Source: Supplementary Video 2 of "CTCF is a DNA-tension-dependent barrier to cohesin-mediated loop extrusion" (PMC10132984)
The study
The authors watch single molecules of the DNA-binding protein CTCF and the loop-extruding complex cohesin on DNA in vitro. No cells are filmed. A 31.8 kb DNA with one CTCF site about 9.7 kb from one end is tethered at both ends in a flow cell. CTCF and cohesin purified from HeLa cells, recombinant NIPBL-MAU2 and ATP are added; imaging is at 37 °C without buffer flow.

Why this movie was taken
It is one example of a cohesin-made loop and CTCF on the same DNA. Red: DNA (Sytox Orange); a loop is a bright spot, brighter as it grows. Cyan: CTCF (JF646). Left: clock and side and top cartoons (authors' interpretation; arrow is CTCF, its tip the N-terminal side; not exactly to scale). Next: raw images, then kymographs of DNA, CTCF and merge, already complete at the start. Below: loop size (red) and loop-CTCF distance (white), then positions (loop red, CTCF cyan). Frames 0.4 s apart, 0 to 128.4 s. Scale bar values are not printed. Text above is the authors' commentary.

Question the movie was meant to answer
How do the loop's size and position, and the position of CTCF, change over time relative to each other?

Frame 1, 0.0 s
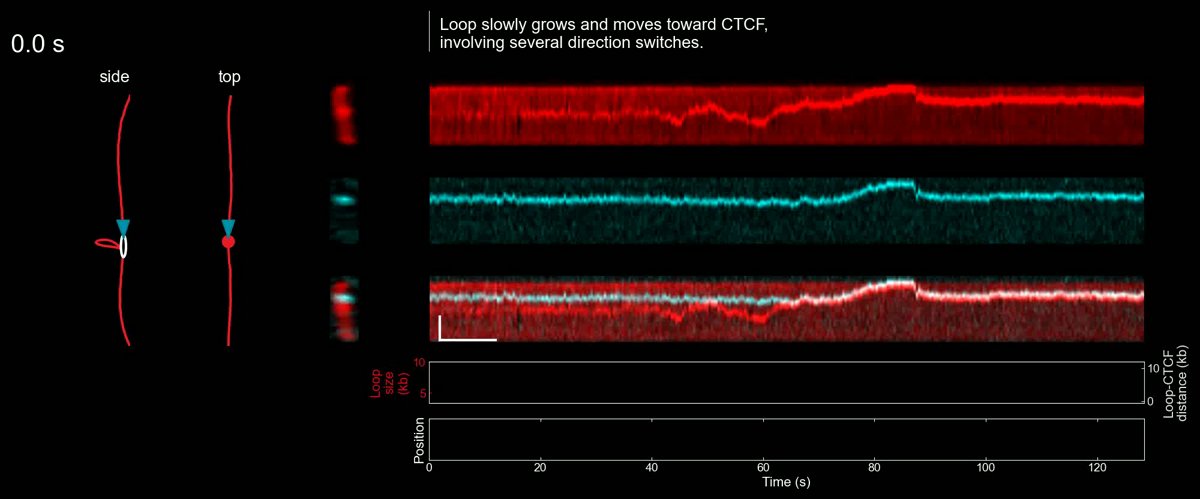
A single DNA molecule, held at both ends, carries CTCF at what is probably its one binding site, with a small cohesin-made loop probably already present a few kilobases away on the longer arm. Cohesin, a ring-shaped ATPase activated by NIPBL-MAU2, is known to reel DNA into loops. In cells, CTCF helps fix where loops end, mainly when cohesin meets its N-terminal side. Cohesin is unlabelled here, so the loop is the evidence for it: extra DNA packed into one spot binds more Sytox Orange.

The CTCF signal is a single compact spot off-centre on the DNA, as expected for a site about 9.7 kb from one end of 31.8 kb. The extra DNA brightness is modest and lies about a seventh of the tether length from CTCF, so the two are not touching, although the cartoon draws them in contact. A slack, moving DNA can also bunch up briefly, and no loop size is measured yet, so one frame cannot prove a loop. The authors draw CTCF's N-terminal tip facing it.

Because the ends are fixed, every base pair entering a loop leaves less slack outside and should raise tension, which is known to slow cohesin. The experiment asks which arm feeds the loop, and whether CTCF blocks cohesin, is bypassed or travels with the loop.

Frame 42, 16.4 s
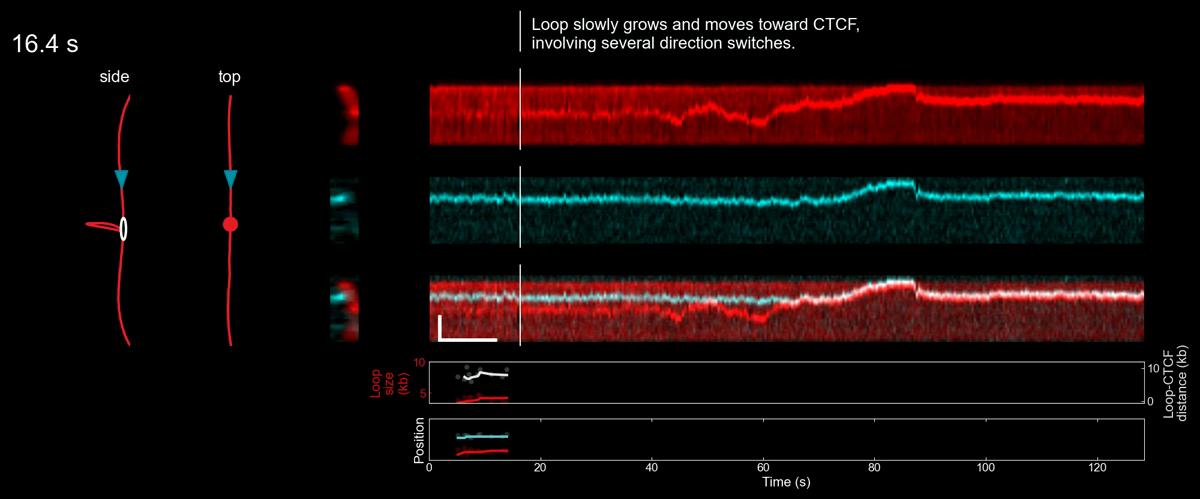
Cohesin probably holds a small loop well away from CTCF, but it is barely resolved and hardly grows, so CTCF is unlikely to be acting as a physical barrier. The first measurements, from about 5 s, put the loop near 3.5 kb and about 4 kb by 9 s. Between about 10 and 15 s the extra DNA almost fades into the rest of the molecule and few measurements are made, so the flat size over those seconds is largely smoothed across a gap. A compact spot returns at about the same place by 16 s, which favours one persisting loop that was blurred or briefly smaller over a lost loop and a new one.

CTCF stays in place, as expected for a protein bound stably to its site. The gap stays between about 7 and 9 kb until about 14 s, within the scatter, so which arm feeds the loop is unresolved. Extrusion from the CTCF side should shorten that gap.

Human cohesin is reported to extrude at 0.5 to 1.0 kb/s in vitro [PMC10132971], so this one is slow. The DNA still wanders sideways between frames, so slack remains and high tension is an unlikely cause; intermittent cohesin activity is one possibility.

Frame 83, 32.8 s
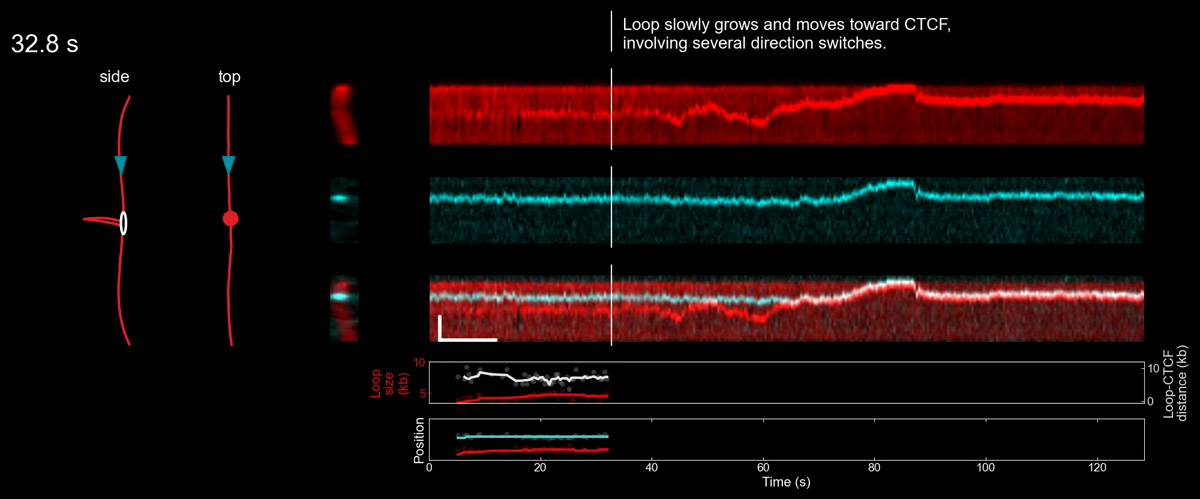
Cohesin now holds a clear, compact loop and adds a little more DNA to it, probably from the CTCF-facing arm, then stalls without reaching CTCF. From about 16 s the loop stands out steadily from the rest of the DNA. It grows from about 4 kb to nearly 5 kb by about 24 s, then levels off or slips back very slightly. That is under 0.1 kb/s, still slow.

The loop-CTCF gap falls from about 8 kb to 7 kb, mostly between 14 and 18 s, and then stays near 7 kb; a dip around 22 s reverses at once and is within the scatter. The loop shifts slightly toward CTCF while CTCF stays put, so cohesin is closing the gap rather than CTCF sliding on DNA. This now favours reeling from CTCF's side, although the change barely exceeds the noise. The direction switches in the commentary are not resolved in these measurements.

With kilobases of DNA still between them, direct contact with CTCF cannot easily explain the stall. Cohesin may be pausing, or small extrusion steps may be balanced by slippage.

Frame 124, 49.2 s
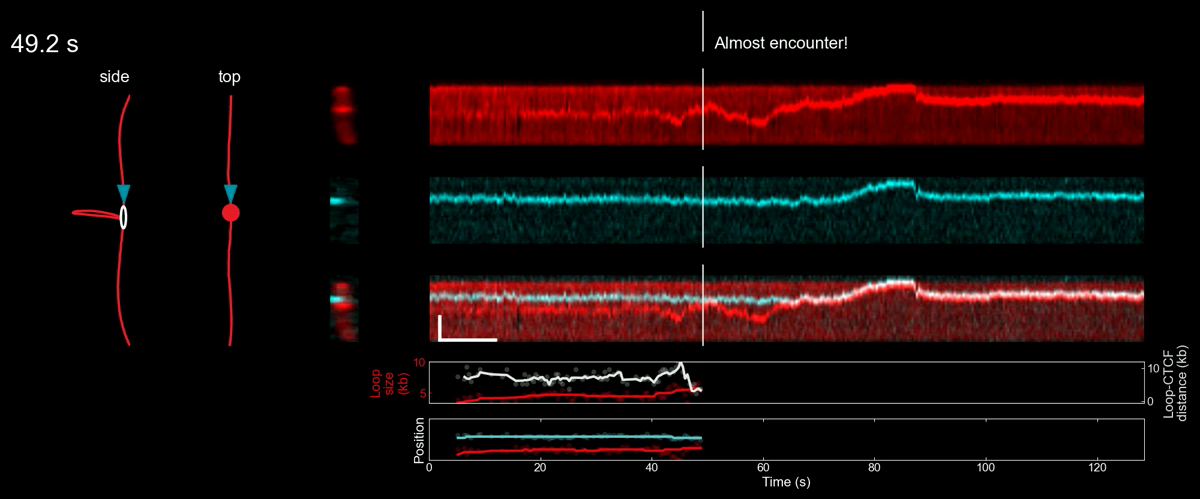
Cohesin leaves its pause, first moving the loop away from CTCF and then swinging it back to a near encounter. Until about 41 s the loop stays near 4 to 5 kb and the gap near 7 kb. By about 45 s the loop has grown to between 5 and 6 kb while the gap has widened to about 11 kb. The gap then collapses to 3 or 4 kb by 48 s, with little further loop growth. The kymograph confirms this out-and-back excursion, so this direction switch is clearly resolved.

Reeling from the far arm alone would enlarge the loop but leave the CTCF-side gap unchanged. Cohesin probably also released DNA on the CTCF side, then reversed, taking DNA from that side while losing it on the other. The return, roughly 2 kb/s, seems too fast for extrusion alone, so slippage or sliding may contribute.

CTCF shifts only slightly toward the loop, probably as the DNA rearranges. The two remain separate, so there is no evidence yet of blocking.

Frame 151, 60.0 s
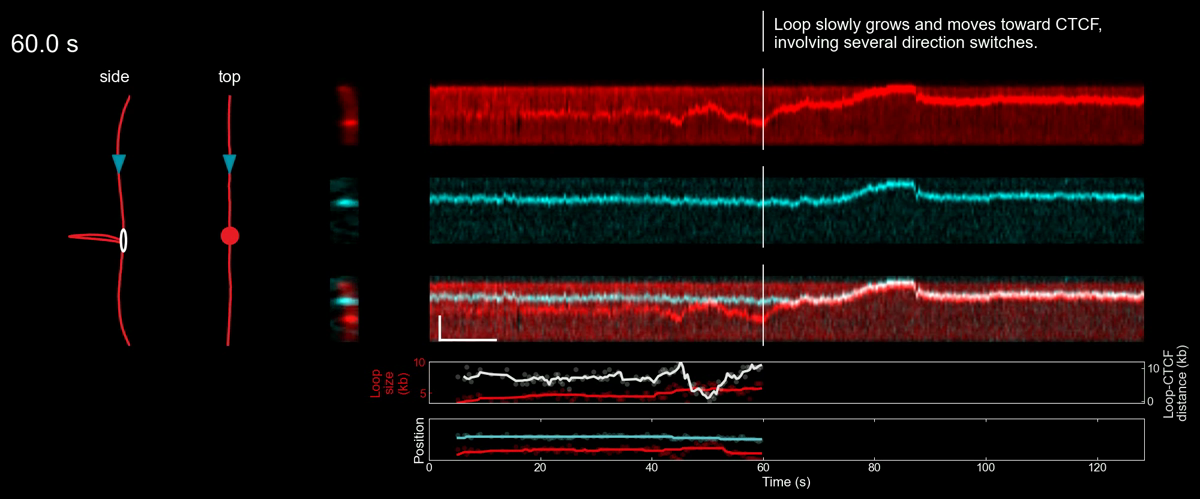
Cohesin brings the loop very close to CTCF but is not captured there, then reverses and carries it away again. The gap closes to about 1 to 2 kb near 50 to 51 s, when the loop and CTCF signals overlap. Such overlap cannot prove contact, because the microscope cannot resolve a short stretch of DNA between them. By 54 s the signals are clearly apart, and the gap reaches about 7 to 8 kb, then widens more slowly to 10 or 11 kb by 60 s.

The loop stays near 5.5 to 6 kb throughout, gaining a few hundred base pairs at most. Several kilobases therefore returned to the CTCF-facing arm while a similar amount was probably drawn from the far arm, so the loop's base moved along the DNA with little net growth. Slippage or sliding again seems likely in the fast phase.

A brief contact could have triggered this reversal, but the loop also reversed near 45 s, far from CTCF, so CTCF need not be the cause. CTCF remains bound, shifting only slightly toward the loop.

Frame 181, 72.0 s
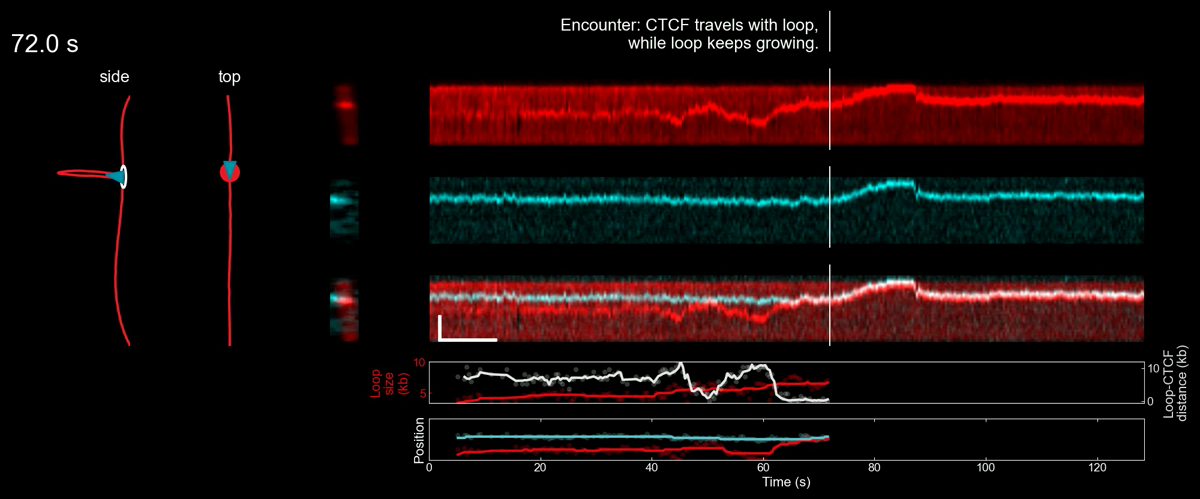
Cohesin brings the loop to CTCF a second time and the two now stay together, but the loop gains almost nothing during this first stretch of contact. The gap falls from about 10 kb to 1 kb or less between roughly 61 and 64 s, while CTCF barely moves; the last small separation closes by about 66 s. The loop gains only about half a kilobase during the approach, so most of the DNA taken from the CTCF side must have been released into the far arm. At several kb/s, this again points to slippage or sliding as well as extrusion.

Unlike the brief approach near 50 s, the overlap lasts for the rest of this interval, at least 6 s. Loop size stays near 6.5 to 6.7 kb from about 63 to 72 s, a change within the scatter, so cohesin has paused at CTCF. CTCF may be holding it, although it also paused earlier far from CTCF. The pair steps toward CTCF's nearer DNA end at about 66 to 67 s and partly returns, leaving a small net shift. That hints that DNA from beyond CTCF is already passing into or through the loop.

The loop arrived on CTCF's N-terminal side, which is known to bind cohesin and could hold them together. The cartoon places CTCF inside the loop, but these images cannot distinguish that from CTCF sitting at its base.

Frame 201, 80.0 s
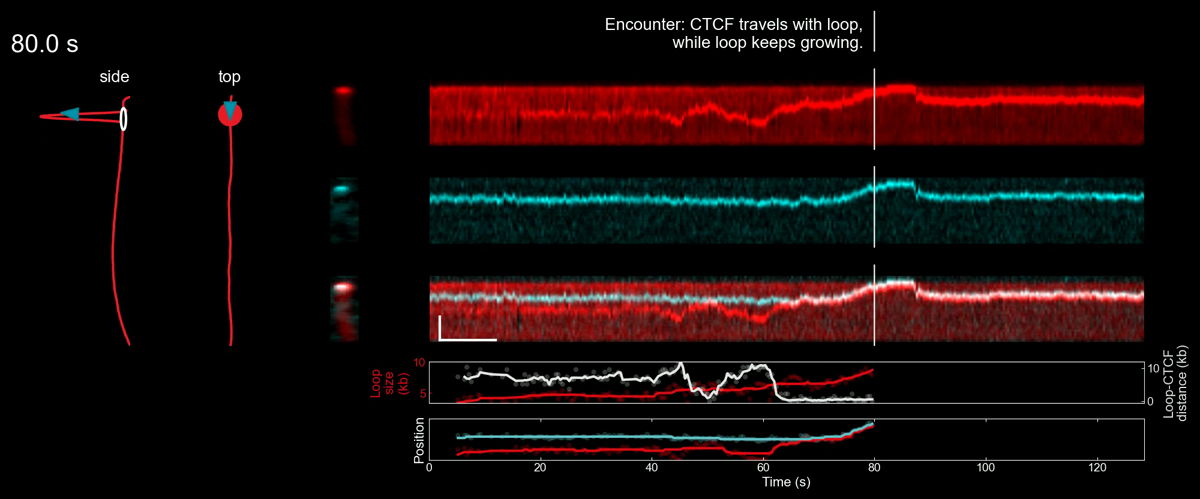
Cohesin now clearly reels in DNA from beyond CTCF, and CTCF travels with the loop instead of stopping it. The loop grows from about 6.5 to 9 kb in 8 s, roughly 0.3 kb/s and well above its earlier average. Loop and CTCF move together toward CTCF's nearer DNA end, accelerating after about 75 s, while their gap stays near 1 kb or less. Feeding from the far arm alone would shift them the other way, so the short arm must be losing DNA, as the last note suspected.

The pair ends close to the tether. That shift looks larger than 2 to 3 kb of growth would give, so cohesin probably also passes some DNA into the far arm.

CTCF has most simply passed cohesin while still on its site and now lies inside the loop, as the authors draw it. Cohesin pushing CTCF along the DNA would give the same overlapping signals. Either way, this encounter on the N-terminal side did not block extrusion.

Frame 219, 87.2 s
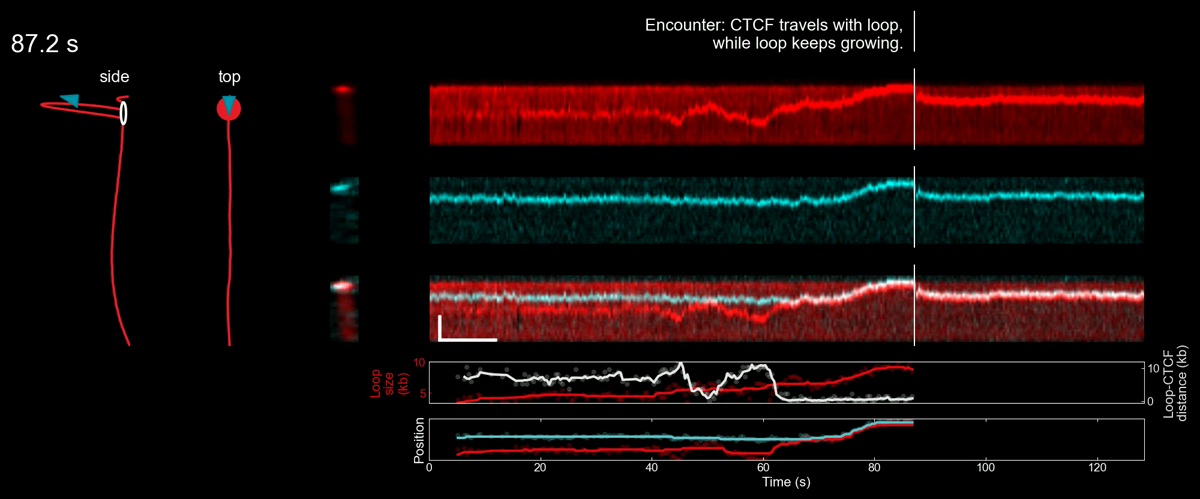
Cohesin adds the last DNA it can easily draw from CTCF's side and then stalls, with CTCF still travelling with the loop. The loop grows from about 9 to a little over 9 kb by roughly 84 s, then holds level or slips back slightly. Loop and CTCF complete their shift toward the nearer tether and level off at the same time, while their gap stays near 1 kb. The commentary's "keeps growing" therefore fits only the first half of this interval.

Growth stopping just as the loop reaches the tether suggests that the short arm is nearly used up, leaving cohesin little to reel in from that side. Rising tension or an ordinary pause, as seen earlier far from CTCF, could also explain it. CTCF itself is a less likely cause, because the loop grew by 2 to 3 kb after joining it.

No growth from the long arm is evident, although DNA remains there, so cohesin has not visibly switched sides. Whether CTCF sits inside the loop or at its base remains unresolved.

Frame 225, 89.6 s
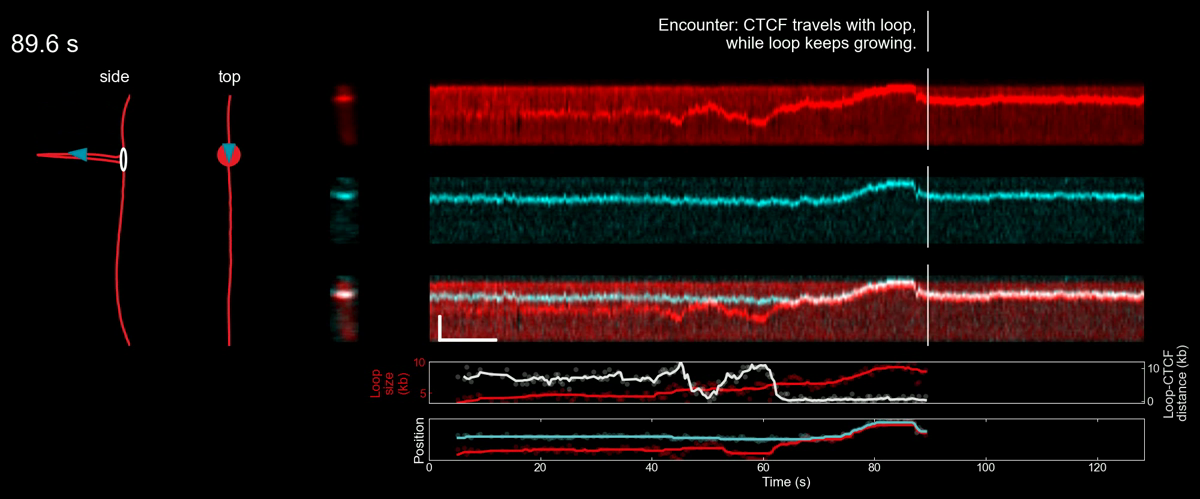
Cohesin abruptly loses its hold on the DNA it took from CTCF's short arm, but the loop survives and CTCF stays with it. Starting at 87.2 s, loop and CTCF jump together away from the nearer tether within about 0.4 s. They rebound slightly, then creep a little further from the tether to the end of the interval, so the relaxation is not finished in one step.

The loop briefly looks much smaller during the jump. For two frames, 87.6 and 88.0 s, it is dimmer relative to the arms and more spread out, and two individual size measurements fall to about 6.5 kb before the smoothed value settles near 8.5 kb. Cohesin may have let 2 to 3 kb slip out of the loop, mostly into the short arm, and recovered much of it. Recovery within about a second would be too fast for ordinary extrusion, so a loop blurred or momentarily out of focus as it recoiled is equally possible. Tension in the nearly exhausted short arm could have triggered the slip, supporting the earlier explanation for the stall. Release of a loop stuck near the tether would also look like a recoil.

The position after the jump implies that several kilobases returned to the short arm, more than the lasting loss of under 1 kb from the loop, so some DNA probably crossed from the long arm. The measured gap stays near 1 kb or less. The short arm is still shorter than the 9.7 kb to CTCF's site, so a CTCF still on its site would lie inside the loop; at the loop's base on this side, it must have been moved.

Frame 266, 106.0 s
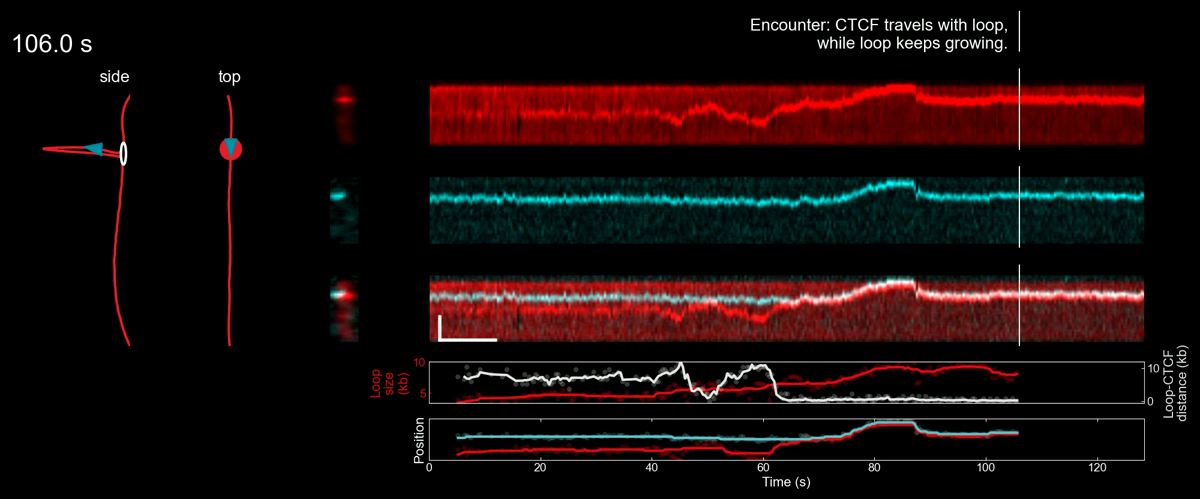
Cohesin regains the DNA lost around the backward jump, stops at about the same loop size as before, then gives up roughly 1 kb with CTCF still at the loop. The loop grows from about 8.5 to a little over 9 kb by 97 s, holds until about 100 s, then shrinks to just above 8 kb by 104 s and levels off. "Keeps growing" fits only the first part.

During regrowth the pair drifts slightly away from the nearer tether, hinting that cohesin draws on the long arm. At about 101 s, as shrinkage begins, both step slightly back toward that tether, so the lost DNA probably slipped into the long arm.

A second plateau near 9 kb, now away from the tether, weakens the earlier idea that an exhausted short arm caused the stall; overall DNA tension could limit both, though two plateaus may be coincidence. CTCF stays within about 1 kb throughout, so its association survives growth and slippage, but whether inside the loop or at its base remains unresolved.

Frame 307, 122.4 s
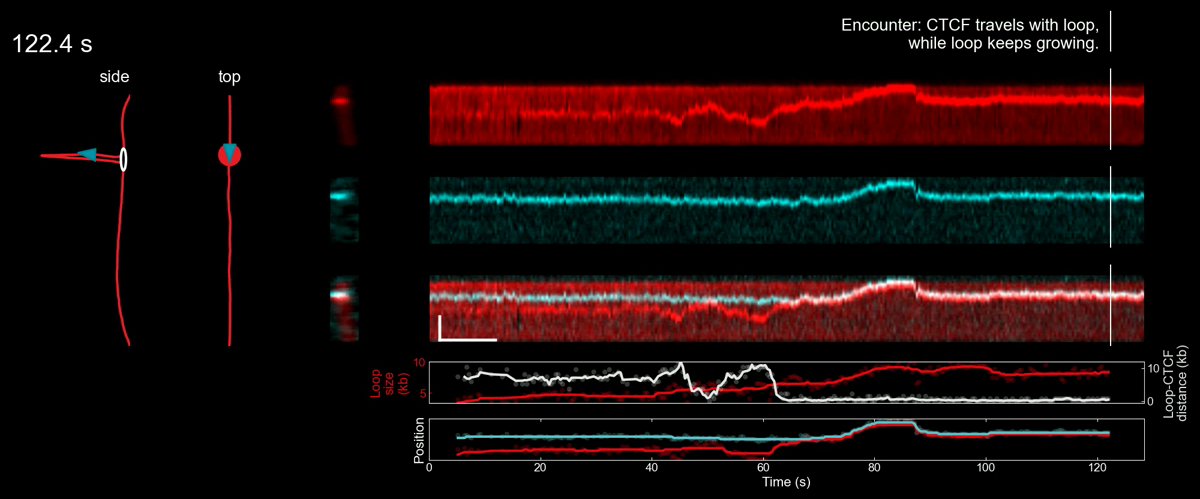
Cohesin mostly holds the loop without enlarging it, and CTCF stays with it. After the slip, the loop remains just above 8 kb for about 16 s, with at most a few hundred base pairs gained near the end, which is within the scatter. "Keeps growing" therefore does not describe this interval. Loop and CTCF keep the same position, so neither arm shows a net gain or loss of DNA.

This plateau lies about 1 kb below the two earlier ones. If DNA tension alone set the limit, cohesin should have been able to regrow to about 9 kb, so the tension explanation offered at 106 s is weakened for this stall. Probably cohesin has paused, or small extrusion steps are balanced by slippage. CTCF could be stabilising the pause, but cohesin also paused when CTCF was kilobases away.

The gap stays near 1 kb, with a slight rise around 114 to 117 s that is no larger than the scatter. CTCF's lasting association still fits a place inside the loop or at its base.

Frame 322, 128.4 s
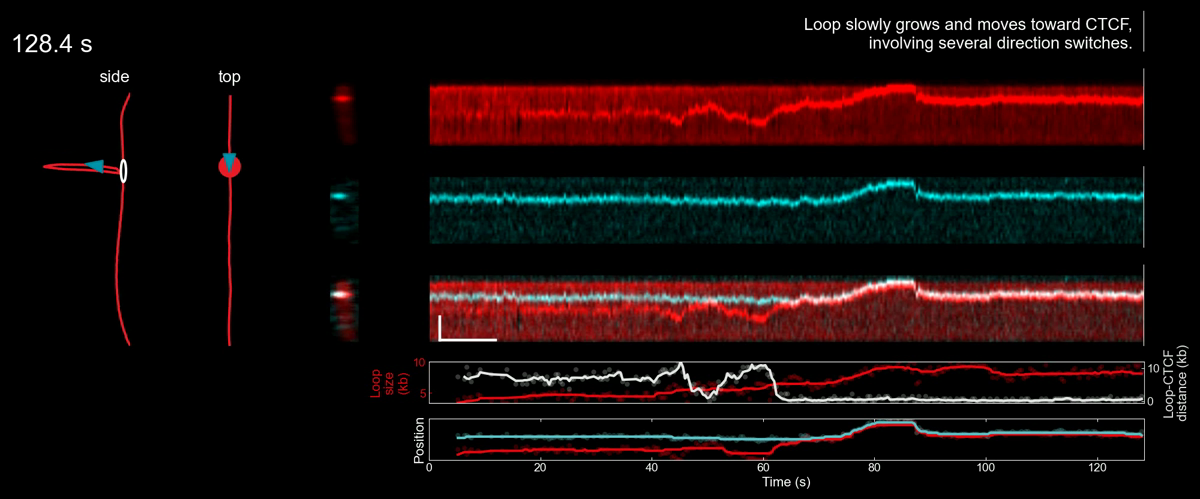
Cohesin is still holding the loop and CTCF at the end of the recording, with no net growth. The loop stays just above 8 kb and its measured distance from CTCF stays within about 1 kb. In the last few seconds both shift very slightly away from CTCF's nearer tether. If that is real, a little DNA passed from the long arm through the loop into the short arm, but the shift is close to the measurement limit. The commentary's return to "moves toward CTCF" does not fit this final frame, because they already overlap.

Over the whole movie, cohesin changed direction several times before meeting CTCF, and the loop later grew by 2 to 3 kb with CTCF travelling along. CTCF therefore did not act as an absolute barrier here, even when met from its N-terminal side. Their association has lasted more than a minute and survived slippage, which fits CTCF on its site inside the loop, though CTCF at the loop base is not excluded.

